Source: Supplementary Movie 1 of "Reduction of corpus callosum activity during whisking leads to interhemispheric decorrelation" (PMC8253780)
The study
The authors record from both barrel cortices (whisker somatosensory cortex) of awake, head-fixed mice and manipulate or image the callosal connection, to test how communication between the hemispheres relates to whisking and quiet wakefulness.

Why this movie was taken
It is an example of the axon imaging. A C57BL/6 mouse was injected in the barrel cortex of one hemisphere with AAV-Syn-GCaMP6s (calcium sensor, brighter when calcium rises). Axons crossing to the other hemisphere were filmed there by two-photon microscopy through a cranial window, in layers 1 to 2/3, with the mouse head-restrained on a treadmill in the dark. Top: GCaMP6s fluorescence in greyscale; the red outline labelled 1 is the measured axon region; scale bar 20 µm. Bottom: traces drawn over time, red = fluorescence change (Df/f) in the outline, black = whisking activity, taken from a simultaneous video of the whisker pad. The time axis runs from 0 to about 37 s. The imaging rate of this particular movie is not stated.

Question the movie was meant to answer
How, if at all, is the calcium signal of a callosal axon related in time to the animal's whisking?

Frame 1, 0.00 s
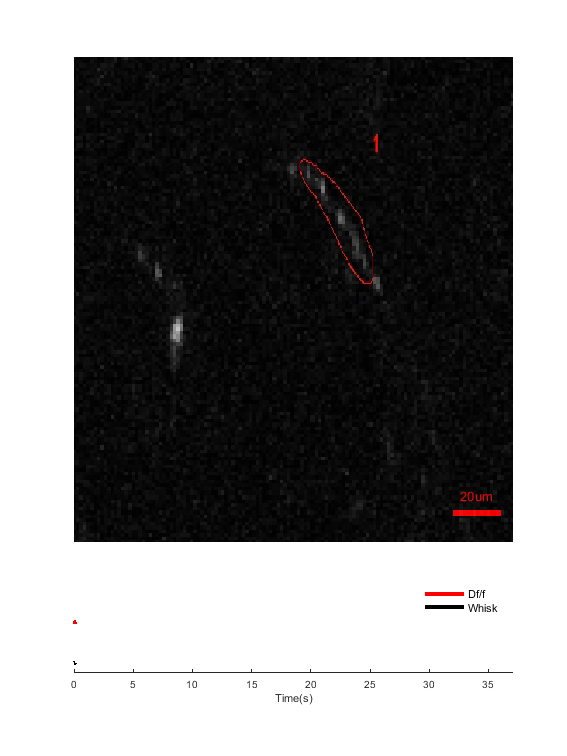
Callosal neurons are glutamatergic pyramidal cells, mainly in layers 2/3 and 5, whose axons cross the corpus callosum and contact excitatory cells and interneurons in the opposite barrel cortex. The cell bodies here lie in the injected hemisphere, so the labelled processes are most likely their long-range axons. When a spike invades such an axon, voltage-gated calcium channels open, calcium triggers glutamate release, and GCaMP6s binds some of that calcium and brightens. The sensor rises and decays slowly, over hundreds of milliseconds to seconds, so it reports bouts of firing better than single spikes. The experiment asks whether this traffic between hemispheres rises, falls or stays unchanged when the mouse whisks, and which signal leads.

At the start, the outlined axon stands out as a string of beads over roughly 60 µm, with one more bead just beyond each end of the outline; these are probably en passant boutons joined by shafts too thin to resolve. The first point of its trace sits well above the foot of the plot, which fits an axon still carrying calcium from recent spikes, although one frame cannot show which way the signal is moving. A neighbouring process carries two beads and one much brighter spot. The spot is about 4 by 10 µm, larger than a single bouton usually is, so it may be a thicker or more strongly filled stretch of process. Both traces hold only their first point, so neither the axon's baseline nor the animal's whisking state can be judged yet.

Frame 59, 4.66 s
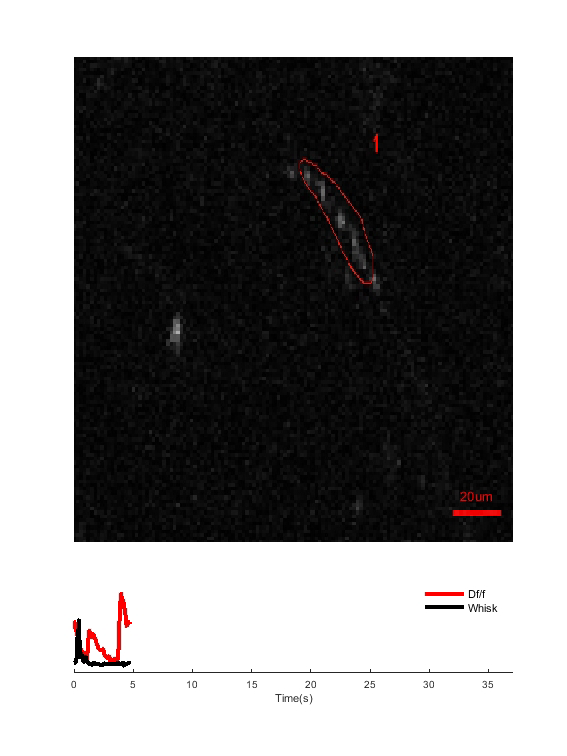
The callosal axon fires in discrete bouts, and both clear bouts here begin after the main whisk is over. Axonal calcium is raised when the movie opens and falls close to baseline within a second, while a brief whisk peaks near 0.4 s and tails off by about 1 s. Calcium then jumps at about 1.2 s, as the last of the whisk dies away, and decays over roughly two seconds; a larger transient starts near 3.7 s while the whiskers are still. The steep rises and slower falls fit spikes opening calcium channels, followed by calcium clearance and slow release from GCaMP6s. In the larger bout the beads brighten together and the axon's continuation beyond the outline appears, as expected if spikes invade the whole branch.

The neighbouring process behaves differently: its beads brighten during the first whisk, are bright at 0.80 s when the outlined axon is dim, and have faded during the large bout. It is probably a separately active axon, and whisking does not silence it here.

The tissue shifts by about 3 µm during the whisk, but the outlined beads dim even when followed through that shift, so their early fall is not simply sideways movement. It could still be ordinary decay, and one whisk cannot show whether whisking suppresses firing.

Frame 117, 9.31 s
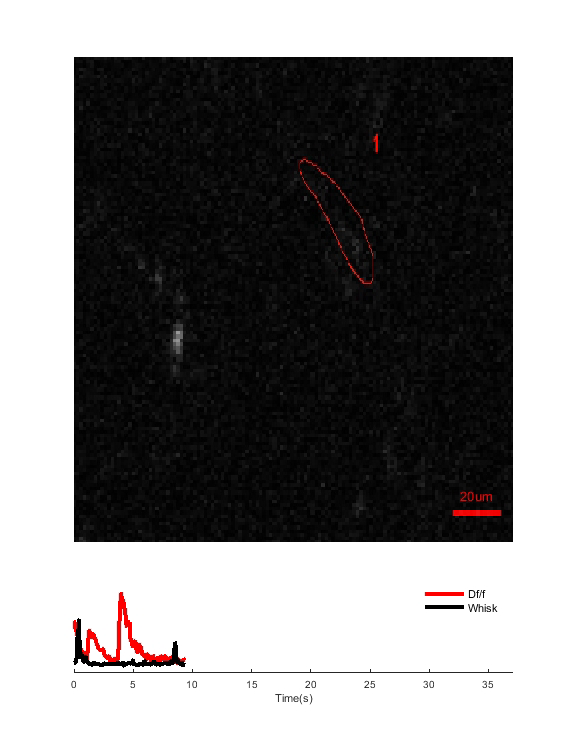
The outlined callosal axon falls silent during continued rest, so stillness permits firing but does not keep it going. Its calcium decays from the large bout to near baseline just after 6 s, as spiking wanes, calcium is pumped out and buffered, and GCaMP6s releases it. A brief shoulder near 4.5 s and a small bump near 5.5 s could be a few extra spikes.

The mouse then makes a second, smaller whisk at about 8.5 s, and no clear transient follows by 9.3 s. The tissue shifts by roughly 5 µm around this whisk, yet the beads remain dim when followed through the shift, so the silence is probably real. The axon had already been quiet for about two seconds, so this whisk gives no immediate sign of driving it but cannot test suppression, with so little signal left to lose.

The neighbouring beaded axon fires on its own schedule: its beads start to brighten near 7.6 s, before the whisk, are bright at 7.79 s, and have nearly faded by 9.31 s while the outlined axon stays dim. This strengthens the case for separate parent neurons. The large bright spot beside it persists throughout, so its brightness probably reflects sensor content or structure more than bouts of firing.

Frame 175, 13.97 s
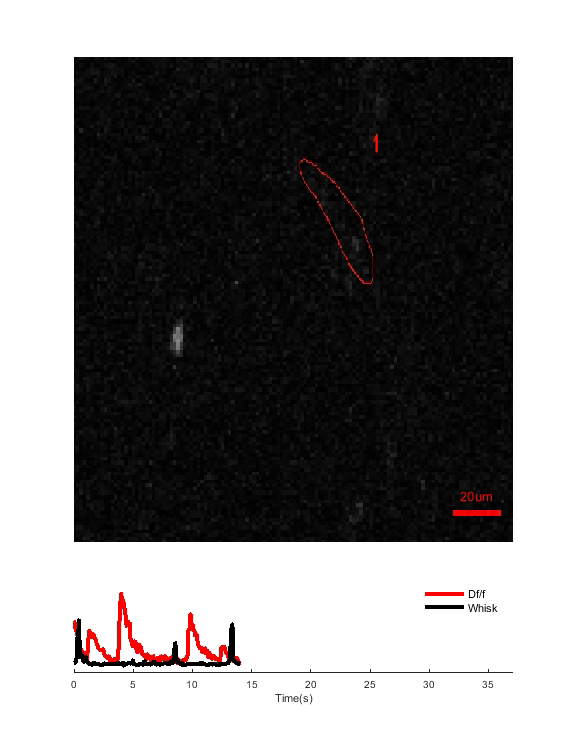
The callosal axon resumes firing while the mouse rests. Calcium climbs steeply from about 9.5 s, roughly a second after the second whisk, and the outlined beads light up together at 10.11 s, again fitting spikes invading the whole branch. The signal decays over about two seconds, and a much smaller bout near 12.4 s, probably fewer spikes, follows with no whisk just before it.

The third whisk, at about 13.3 s, arrives when that small signal has already mostly decayed, so it cannot have started the decline. No new transient appears by 13.97 s.

The first two whisks were each followed by a bout about a second later, so release after whisking is possible, though other bouts lack this lead-in and chance remains likely.

The neighbouring beads are active too, but begin to brighten a few tenths of a second later, near 10 s, and stay bright at 10.84 s as the outlined axon fades: overlapping yet differently timed firing, perhaps reflecting shared cortical input during rest.

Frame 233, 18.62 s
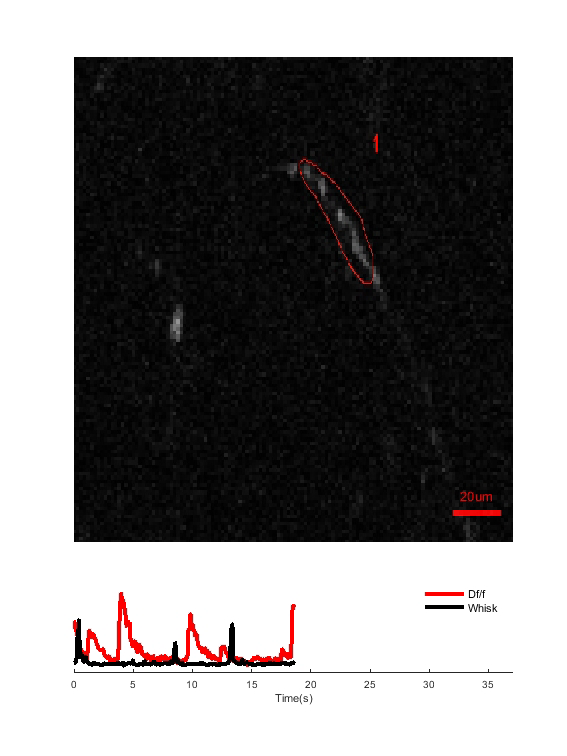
The callosal axon stays almost silent for about four seconds after the third whisk, then fires a strong bout while the whiskers are still. Its calcium hovers near baseline, with only a slight, ambiguous swell around 15.5 s. A small transient near 17.6 s, probably a few spikes, precedes a steep rise at about 18.4 s, which fits a denser burst whose calcium adds up faster than it is cleared.

At 18.62 s the outlined beads are bright together, and the axon's faint continuation appears past both ends of the outline, reaching roughly 100 µm beyond the lower end. This again fits spikes travelling along the whole axon and probably invading many boutons.

The long delay weakens my idea of release about a second after whisking: three whisks now have no consistent lag to firing. The strong bouts still all arise at rest, probably from activity in the opposite cortex. The neighbouring beads are faintly visible too, so some shared drive remains possible.

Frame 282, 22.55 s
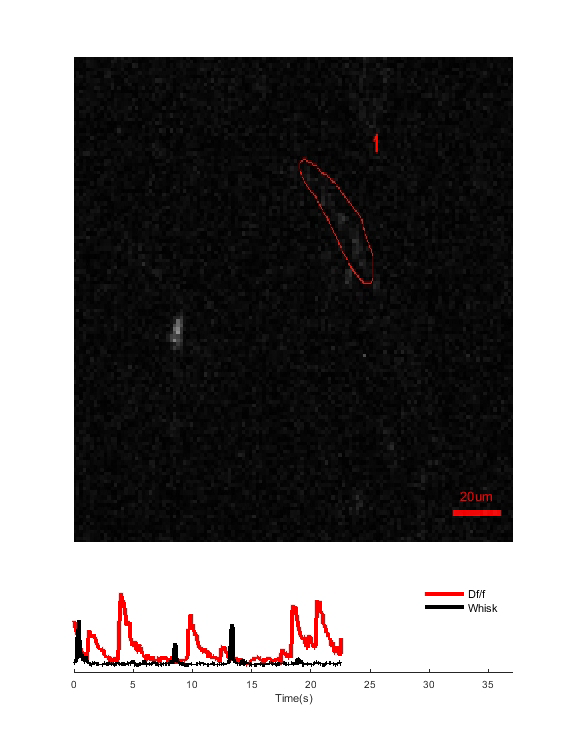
The callosal axon stays active in a cluster of bouts, restarting before its calcium has cleared. After the burst at about 18.5 s, calcium falls to well above its earlier baseline, shows a small bump near 19.9 s that probably reflects a few spikes, then climbs steeply at about 20.5 s to a similar peak. The beads and the axon's continuation are bright again at 21.27 s, and a new rise begins at about 22.5 s. Such clustering probably reflects repeated active periods in the parent neuron's cortex.

The whiskers are almost still, apart from a flicker near 19 s. It falls during the calcium decline, but earlier declines without whisking look similar, and a tissue shift of a few micrometres by 19.26 s may contribute, so suppression is not shown. The beads remain dim at 20.55 s although the trace is already high, so fine lags need caution.

The neighbouring beads stay faint through the second bout, weakening the case for shared drive.

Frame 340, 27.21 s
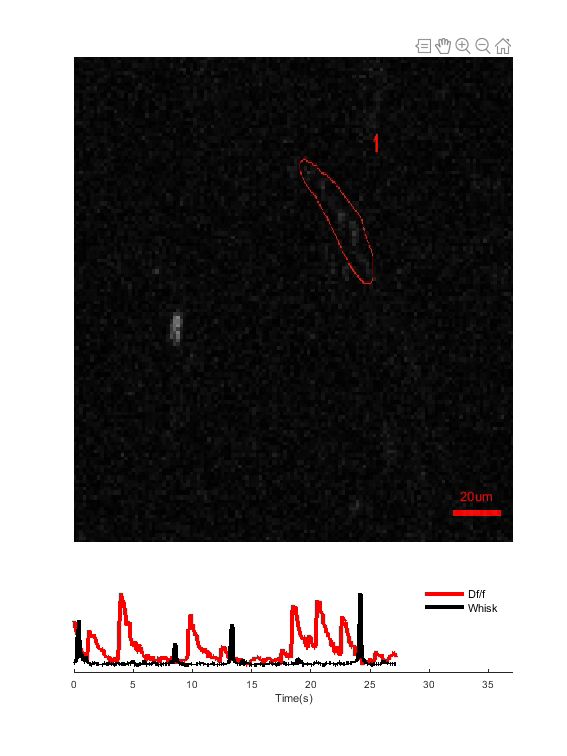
The callosal axon completes a third bout and then goes quiet around the strongest whisk so far. Its calcium peaks near 22.7 s at rest, and the beads are still bright together at 23.36 s. Calcium is already falling when the whisk begins near 24 s, and roughly three-quarters of the transient is gone by then, so whisking did not start the decline. The small remainder then drops to near baseline by about 24.5 s, and only small swells, perhaps a few spikes, follow near 25.5 and 27 s.

The whisk ends a cluster of three bouts spaced about two seconds apart, so the notable observation is the missing next bout, not the fall itself. In other recordings, whisking reduces the slow voltage fluctuations that excitatory barrel cortex neurons show in quiet wakefulness, although their mean firing did not change significantly [PMC10263341]. Loss of those fluctuations could remove the drive for bursts in the parent neuron.

The tissue is shifted a few micrometres at 24.88 s, but the beads are dim even when followed through the shift, and remain dim at 25.68 s after it returns. Calcium is therefore probably low, but the cluster may simply have ended.

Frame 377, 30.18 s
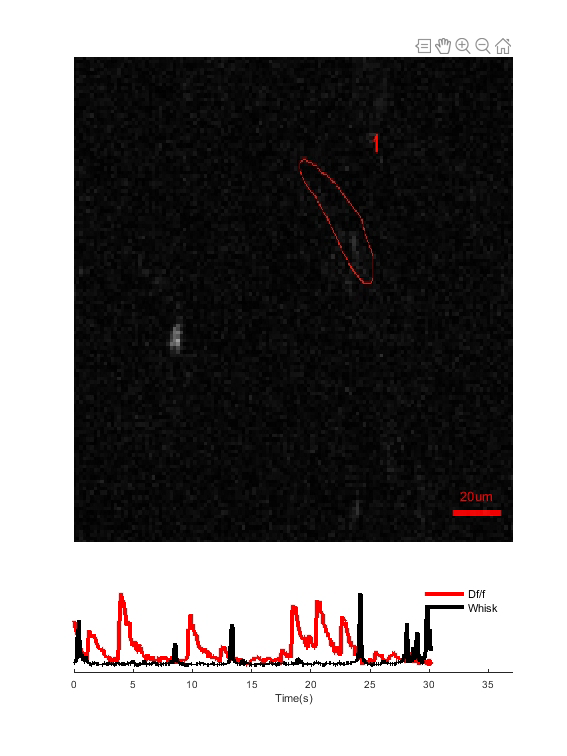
The callosal axon stays quiet as the mouse moves from isolated whisks into a sustained bout. Whisking restarts near 28 s and comes in three bursts, the last and strongest just before 30 s, while axonal calcium stays at or near baseline. The small swell near 27 s had already faded, so whisking did not end it.

Repeated whisking therefore evokes no visible firing here, which argues against this axon simply relaying whisker movement or its sensory feedback. In other work, acetylcholine rises in barrel cortex during whisking and helps suppress the slow voltage fluctuations of quiet wakefulness [PMC7927912], conditions that could keep the parent neuron from bursting. Suppression remains unproven, because the axon had already been almost silent for about three seconds of rest before this whisking began.

The tissue shifts by roughly 4 µm at 30.18 s and may lower the measured signal, but the beads stay dim when followed through the shift, and are also dim at 29.70 s with the tissue in its usual place, so the silence is probably real.

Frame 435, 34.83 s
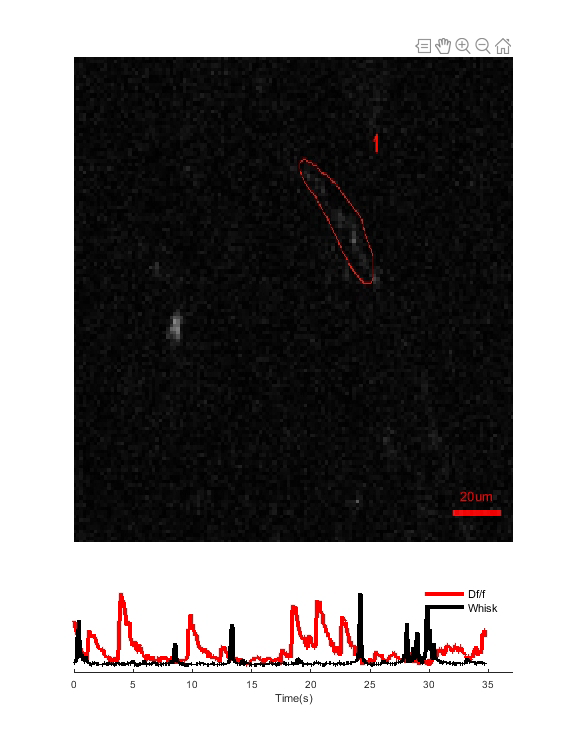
The callosal axon becomes active again as the mouse settles back into rest. Calcium begins to rise at about 30.5 s, as the last whisking burst dies away, and holds a low, uneven plateau from about 31 to 33 s with the beads faintly visible. The plateau outlasts the decay of a small transient, so it probably reflects sparse, repeated spikes. Calcium then dips near 33.5 s, alongside a weak whisker flicker at about 33.2 s and a tissue shift of several micrometres. The beads are dim even when followed through that shift, so the dip is probably a real pause, but its cause is open. Calcium next climbs in steps and jumps at about 34.6 s, probably a denser burst, with the whiskers almost still; the pictures trail the trace by a few tenths of a second, so the beads are still dim at 34.83 s.

This return strengthens the link between firing and rest, perhaps because slow, synchronized drive to the parent neuron recovers once whisking stops. The first rise also appears when the beads are followed, so it is not just recovery from the earlier shift. The firm bout follows sustained whisking by about four seconds, so the lag remains variable, and one axon cannot prove suppression. The neighbouring beads stay weak, giving little sign of shared drive.

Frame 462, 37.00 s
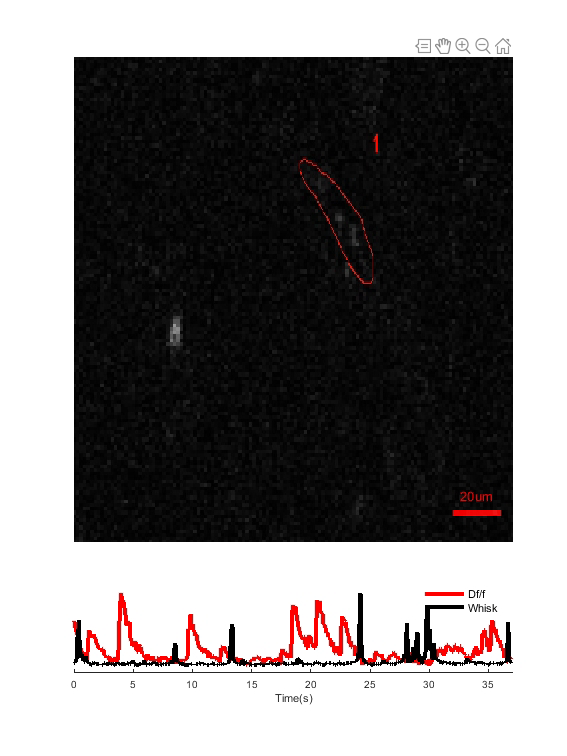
The callosal axon completes a pair of closely spaced bouts at rest, and its calcium is nearly cleared when the mouse whisks again. After the burst at about 34.6 s, calcium dips only briefly, then climbs to a slightly higher peak near 35.4 s, probably because the parent neuron fires again before clearance is complete. The outlined beads are bright together at 35.96 s and dim by 36.60 s. The final whisk comes near 36.7 s, so it cannot have started this decline; the last small drop coincides with it, but ordinary decay or a tissue shift of about 2 µm could explain that.

Across the movie, every large transient begins while the whiskers are almost still, and no whisk immediately evokes one. Rest therefore seems to permit firing without guaranteeing it, consistent with intermittent drive from the opposite cortex. Active suppression by whisking remains unproven: several whisks arrived when calcium was already low or falling, and this is one axon over 37 s.

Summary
Callosal pyramidal neurons send axons to the opposite barrel cortex, where spikes open calcium channels and trigger glutamate release. GCaMP6s reports that calcium with a slow decay. The outlined axon fired in discrete bouts, its beads brightening together, as expected if spikes invade the whole branch. Its calcium started raised and fell during the first whisk (about 0.4 s), while beads of a neighbouring process brightened. Bouts began near 1.2, 3.7 and 9.5 s, with silence from just after 6 to 9.3 s and a smaller bout near 12.4 s. After the whisk at 13.3 s it stayed almost silent for four seconds, then fired a cluster near 18.4, 20.5 and 22.5 s. About three-quarters of the last transient was gone when a strong whisk came near 24 s. Calcium stayed low through repeated whisking from 28 to 30 s, rose to a weak plateau from 31 to 33 s, and jumped at 34.6 s and again to a peak near 35.4 s. Intermittent drive from the opposite cortex during rest probably explains this pattern.

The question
The movie answers partly: axonal activity and whisking largely alternate. Every large transient begins with the whiskers almost still, as the completed trace at 37.00 s shows, and no whisk immediately evokes one. The 30.18 s frame shows low calcium during sustained whisking, followed by renewed activity at rest. Calcium averages about 7% of its largest peak during whisking and 18% at rest, a difference only borderline against chance (shuffling the whisk times matches it in roughly 5–9% of cases). The lag from whisking to the next clear bout varies from about one to five seconds, so whisking does not time the firing; the pictures trail the traces by up to 0.4 s late in the movie, so finer lags between them should not be read. Rest permits firing without ensuring it, as the quiet axon at 9.31 s shows. The tissue shifts by several micrometres, with whisking and also at rest; the low signal persists when the beads are followed sideways, but movement in depth cannot be excluded. Suppression is unproven: most whisks met low or falling calcium, and this is one axon over 37 s.

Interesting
First, the strong bouts near 18.4, 20.5 and 22.5 s are about two seconds apart. This could reflect slow network rhythm in the parent cortex, but three events may be chance (low confidence). Longer recordings with field potentials in the injected hemisphere would test it.

Second, the neighbouring beads brightened during the first whisk and were bright at 7.79 s while the outlined axon was quiet, yet overlapped with it near 10 s; over the whole movie the two signals are uncorrelated. Callosal axons may carry separate messages, and may not all fall quiet when the mouse whisks (moderate confidence that they are separate axons). Imaging many axons, with sparse labelling to trace parents, would test this.

Third, activity returned after sustained whisking as a weak plateau before firm bouts. Drive may recover gradually as cholinergic tone falls, although a weak whisker flicker and a tissue shift near 33.5 s complicate the reading (low confidence). Imaging acetylcholine alongside axonal calcium, with a calcium-insensitive fluorophore to correct for motion, would separate these.

